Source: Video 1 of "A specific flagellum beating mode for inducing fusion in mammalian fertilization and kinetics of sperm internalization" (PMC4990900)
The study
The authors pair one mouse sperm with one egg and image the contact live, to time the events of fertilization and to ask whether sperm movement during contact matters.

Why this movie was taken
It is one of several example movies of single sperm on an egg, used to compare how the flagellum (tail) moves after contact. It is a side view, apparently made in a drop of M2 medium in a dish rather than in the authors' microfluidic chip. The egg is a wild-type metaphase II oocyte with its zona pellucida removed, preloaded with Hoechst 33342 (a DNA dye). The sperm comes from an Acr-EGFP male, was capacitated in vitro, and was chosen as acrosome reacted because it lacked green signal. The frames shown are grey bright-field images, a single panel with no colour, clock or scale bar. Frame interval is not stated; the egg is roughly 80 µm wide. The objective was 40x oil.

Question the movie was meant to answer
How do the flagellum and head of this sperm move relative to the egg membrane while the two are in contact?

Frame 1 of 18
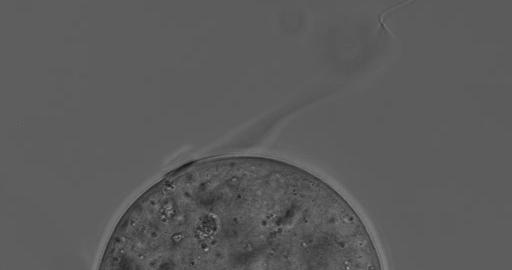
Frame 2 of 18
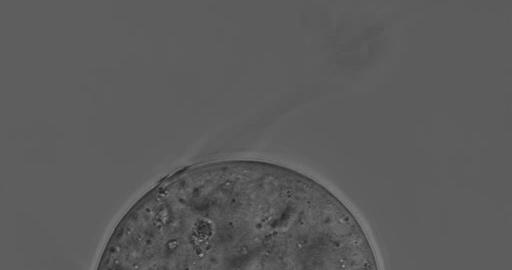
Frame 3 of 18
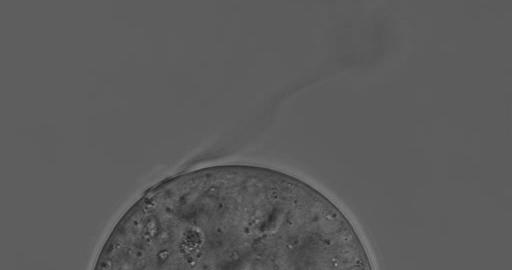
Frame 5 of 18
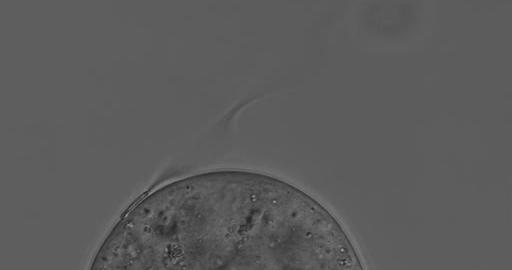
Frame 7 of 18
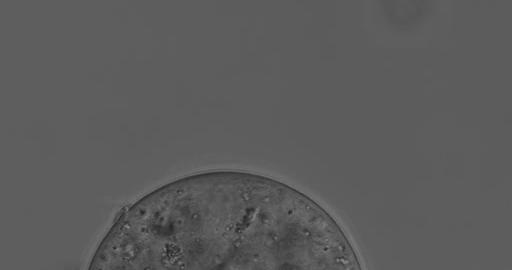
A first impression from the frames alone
A chance tracer moves away from the egg while the tail is on its side, then stays almost still after the tail switches sides. Seen: the blurred disc starts beside the outer flagellum. Over frames 1-7 it travels about 20 µm outward (rough estimate by egg scale), while the egg moves several µm roughly the opposite way. In frames 8-13, with the tail mostly on the other side, the disc hardly moves although the egg still shifts and rolls. Known: a flagellum driving a body forward pushes fluid backward. Inference: if the disc floats freely, a common drift cannot explain the opposite motions, and egg movement without disc movement argues against bulk flow in the second half. This bears on the flow alternative that the notes left open. The disc lies at another depth and may be attached to a surface or partly cut off by the field edge.

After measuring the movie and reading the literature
Drifting speck near sperm tail stops moving
In one movie, one out-of-focus body near a sperm's tail drifts about 20 µm outward while the egg shifts the other way, then nearly stops; it was already slowing before the tail was seen on the other side, so this one event cannot show that the tail moved the fluid.

What could not be tested comes first. The claim that the tail pumped this body outward needs a second tracer, several tail switches, known timing and an immotile control. These movies offer none: 1 disc, 1 sperm and 1 main tail switch in 13 unique frames of 1 movie, with 0 of 4 other movies holding a comparable tracer.

The motion itself is real. The disc moves 19.6 µm outward over frames 1-7, while the egg centre moves 6.2 µm almost exactly opposite; 5 of 6 steps are opposed. From frame 8 to 13 the disc shifts by about 1 µm or less, while the egg centre follows a 10.9 µm path, part of it fit noise. Discs moved artificially to the field edge were recovered within 1 px, so cropping does not make the stop.

The egg also rolls. With the tail on the right, 4 of 4 steps over frames 1-5 are counterclockwise; with the tail on the left, 2 of 2 over frames 7-9 are clockwise. Other steps are small or poorly matched. The direction fits a tail pushing the attached head along the egg, which is inference. Eggs moved and turned by bound sperm are known: the nearest paper I opened estimates 0.34 rpm for a single sperm and discusses reversals. Video 3 is mostly consistent (5 of 7 intervals); video 2, with a weakly beating tail, shows no roll in 6 of 6.

Several measurements speak against a tail-driven disc. Step sizes of disc and egg centre do not correlate (r = -0.38, p = 0.19). Nearly half the travel is one step. The disc was slowing while the tail was still on its side in frame 6, and by frame 7 it was about 98 µm from the sperm head, up from 55 µm, so leaving the tail's reach explains the stop as well as the switch does. In frame 12 a stretch of tail is again above the egg, yet the disc barely moves. Frame timing is unknown; at 0.9 beat/s side changes may pass unseen.

Rivals are a fading flow from the releasing pipette, contact with the tail, and independent drift.

Verdict: the track is confirmed for this one object; its cause is open. Tail-driven flow is the single likeliest reading at about 35%, plus 15% for contact. The source figures that show this experiment (1 and 2), Figures 4 and 6 and the supplement legends report no such tracer.

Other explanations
1. Fading flow from releasing the sperm or withdrawing the pipette (about 27%). For: the sperm is released from a micropipette near the egg, and the disc slows after frame 5. The lower-left corner is darker by less than one grey level in frames 1-2, which compression could give. Against: egg and disc move oppositely, which uniform flow would not do. No pipette is seen.
2. The tail touches or drags the disc (about 15%). For: overlap in frames 1-4. Against: different depth (the disc is defocused), and the largest step comes as the visible tail leaves it.
3. The disc is on the dish and the stage moved (about 7%). Against: opposite egg motion and changing ring size.
4. Independent drift, sinking or convection (about 14%). For: free bodies come and go in video 5, and a left-edge speck may shift about 28 px from frame 11 to 12 while the disc moves about 2 px; its identity is not proven. A smaller second disc in frame 1 may shift about 22 px against 6-7 px for the main disc (weak match, 0.65).
5. Cropping, tracking or focus change faking the motion (about 2%): cropping is excluded by a check.

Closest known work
Nearest paper opened: PMC5335560 (Ishimoto, Ikawa and Okabe 2017; passages read). Same: a bound beating sperm moves and turns a mouse egg; simulated single-sperm values are 5.41 pN and 0.34 rpm, and occasional reversal of rotation is discussed. Differs: experiments on zona-bound eggs with several sperm, no tracer beside one tail.

PMC12894720 (2025; passages read): erratic beating gives abrupt tangential head rotations and failed fusion; no flow evidence in those passages.

PMC8225031 (abstract listing only): sperm are pushers that push fluid behind them.

Left as new: one uncontrolled tracer track beside one sperm on a zona-free egg, and one egg-roll reversal around one tail switch. Searches 24, 29, 30 and 31 gave no direct match by title or abstract.

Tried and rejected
Cropping as the cause of the stop: rejected. Common drift of egg and disc: rejected by opposite displacement. Frames 14-18 as a repeat: rejected, a loop of frames 1-5. Step-size coupling of disc and egg centre: not found. Disc step against egg roll: r = -0.75 over 12 steps, not used as proof because steps are serially dependent, some roll values match poorly and step 4-5 dominates. Frame interval: AVI file not available in the sandbox. High-gain crop of the small disc: saturated, uninformative.

